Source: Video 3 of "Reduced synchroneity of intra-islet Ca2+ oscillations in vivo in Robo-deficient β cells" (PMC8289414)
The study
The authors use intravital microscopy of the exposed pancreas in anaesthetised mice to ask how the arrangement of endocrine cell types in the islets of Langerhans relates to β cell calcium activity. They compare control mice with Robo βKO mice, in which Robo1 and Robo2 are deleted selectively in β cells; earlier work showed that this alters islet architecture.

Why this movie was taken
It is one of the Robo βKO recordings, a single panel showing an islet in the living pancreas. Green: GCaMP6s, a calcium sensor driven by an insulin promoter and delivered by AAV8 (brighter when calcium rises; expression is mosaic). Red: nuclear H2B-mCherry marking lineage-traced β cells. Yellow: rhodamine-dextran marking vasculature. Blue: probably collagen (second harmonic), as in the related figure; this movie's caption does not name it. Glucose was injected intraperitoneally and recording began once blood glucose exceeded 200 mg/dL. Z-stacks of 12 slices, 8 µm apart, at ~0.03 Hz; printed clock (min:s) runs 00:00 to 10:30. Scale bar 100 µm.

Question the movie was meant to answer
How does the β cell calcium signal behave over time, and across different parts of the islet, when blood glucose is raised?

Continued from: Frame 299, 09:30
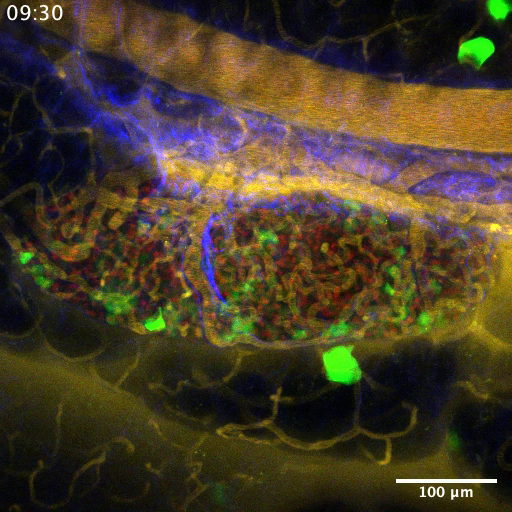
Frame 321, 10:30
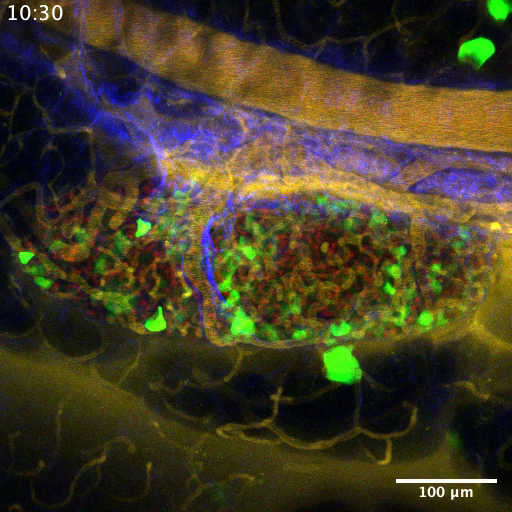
High calcium returns to much of the islet at once and then shifts within it. At 10:00 β cells at the base of the dividing vessel, along the outer margin, throughout the far end and in the smaller lobe depolarise from the near-silence at 09:30. By 10:30 the outer margin and the lower far end are partly repolarising, with the smaller lobe's tip, while GCaMP6s strengthens beside the dividing vessel and in some inner far-end cells and cells facing the large vessel. Capillaries stay sharp. The cells that had begun to brighten near the base and at the tip were followed by their region, and the far end rose with them rather than before or after.

Activation on both sides of the dark core could be excitation relayed by weak gap-junction coupling, or oscillators briefly overlapping, as at 08:30. The second fits the whole recording better: the far end has seven high phases, about 98 seconds apart, while the dividing-vessel region and smaller lobe have six, about 113 seconds apart. The far end thus began ahead of the rest and gained most of a cycle. Any coupling between them is too weak to hold one rhythm.

Linking this to Robo loss needs the control islets, and the core's silence may only reflect absent sensor.

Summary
Β cells convert high blood glucose into calcium entry and insulin release: metabolism closes KATP channels, the membrane depolarises and voltage-gated channels open. In coupled islets, gap junctions help synchronise these cycles. In this Robo βKO islet, GCaMP6s rises and falls repeatedly, but not everywhere at one rate. The far end of the larger lobe goes through seven high phases, about 98 seconds apart, while cells beside the dividing vessel and across the smaller lobe go through six, about 113 seconds apart. The far end therefore starts ahead (high at 00:00 and 02:00, with the rest joining at 00:30 and 02:30), comes to alternate with the rest (far end at 05:30, base at 06:00), and by 08:30 rises after the base. When the rhythms coincide, most of the islet is high together (00:30, 02:30, 08:30) or nearly silent (09:30). Reversible changes among stable capillaries indicate real depolarisation and repolarisation. Sustained glucose is presumed, since it is not shown.

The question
The movie answers this well for one islet. β cell calcium oscillates in regional groups with different periods, and the islet does not behave as one unit. The clearest evidence is the opposite states of the far end and dividing-vessel cluster at 03:00 versus 03:30 and 05:00 versus 05:30, and the extra cycle the far end completes. Coordination is not absent: neighbours usually change together. Any coupling between the two groups is too weak to hold a common rhythm. At matched 30-second sampling, active sites correlate on average at about 0.3 here, against about 0.6 and 0.9 in two control recordings from the same study; two other Robo βKO islets gave about 0.5 and 0.9, so the mutants vary. Sampling every 30 seconds cannot resolve fast waves, and mosaic sensor expression hides some cells. One islet cannot attribute the pattern to Robo loss or altered architecture.

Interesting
1. The far end's shorter period means that its changing order with the base (before it at 02:00, alternating at 06:00, after it at 08:30) is mostly drift rather than a relay. I am fairly sure of the two periods, less sure of the cause: local metabolic differences, lost gap-junction contact, or both. Faster imaging with gap-junction blockade, or silencing the far end to see whether the rest keeps its rhythm, would test it.

2. The larger lobe's centre has many mCherry nuclei but stays dark even at 02:30 and 08:30. Poor AAV delivery or low expression seems likeliest, since a control islet also shows fewer sensor-bright cells in its interior, though unresponsive cells are possible. Staining for GCaMP, or depolarising all cells with KCl in a pancreas slice, would distinguish these; isolated islets are unsuitable because Robo-deficient islets fall apart on isolation (PMC6052079).

3. The collagen-flanked dividing vessel is not the functional boundary. Cells on both sides share the 113-second rhythm, whereas the break falls within the larger lobe, along the outer margin between the base and the far end. Contacts around the vessel or a shared blood supply could link the lobes. I am fairly sure of where the rhythms differ and unsure why. Fast volumetric imaging, flow mapping and connexin 36 staining across that break could test this.

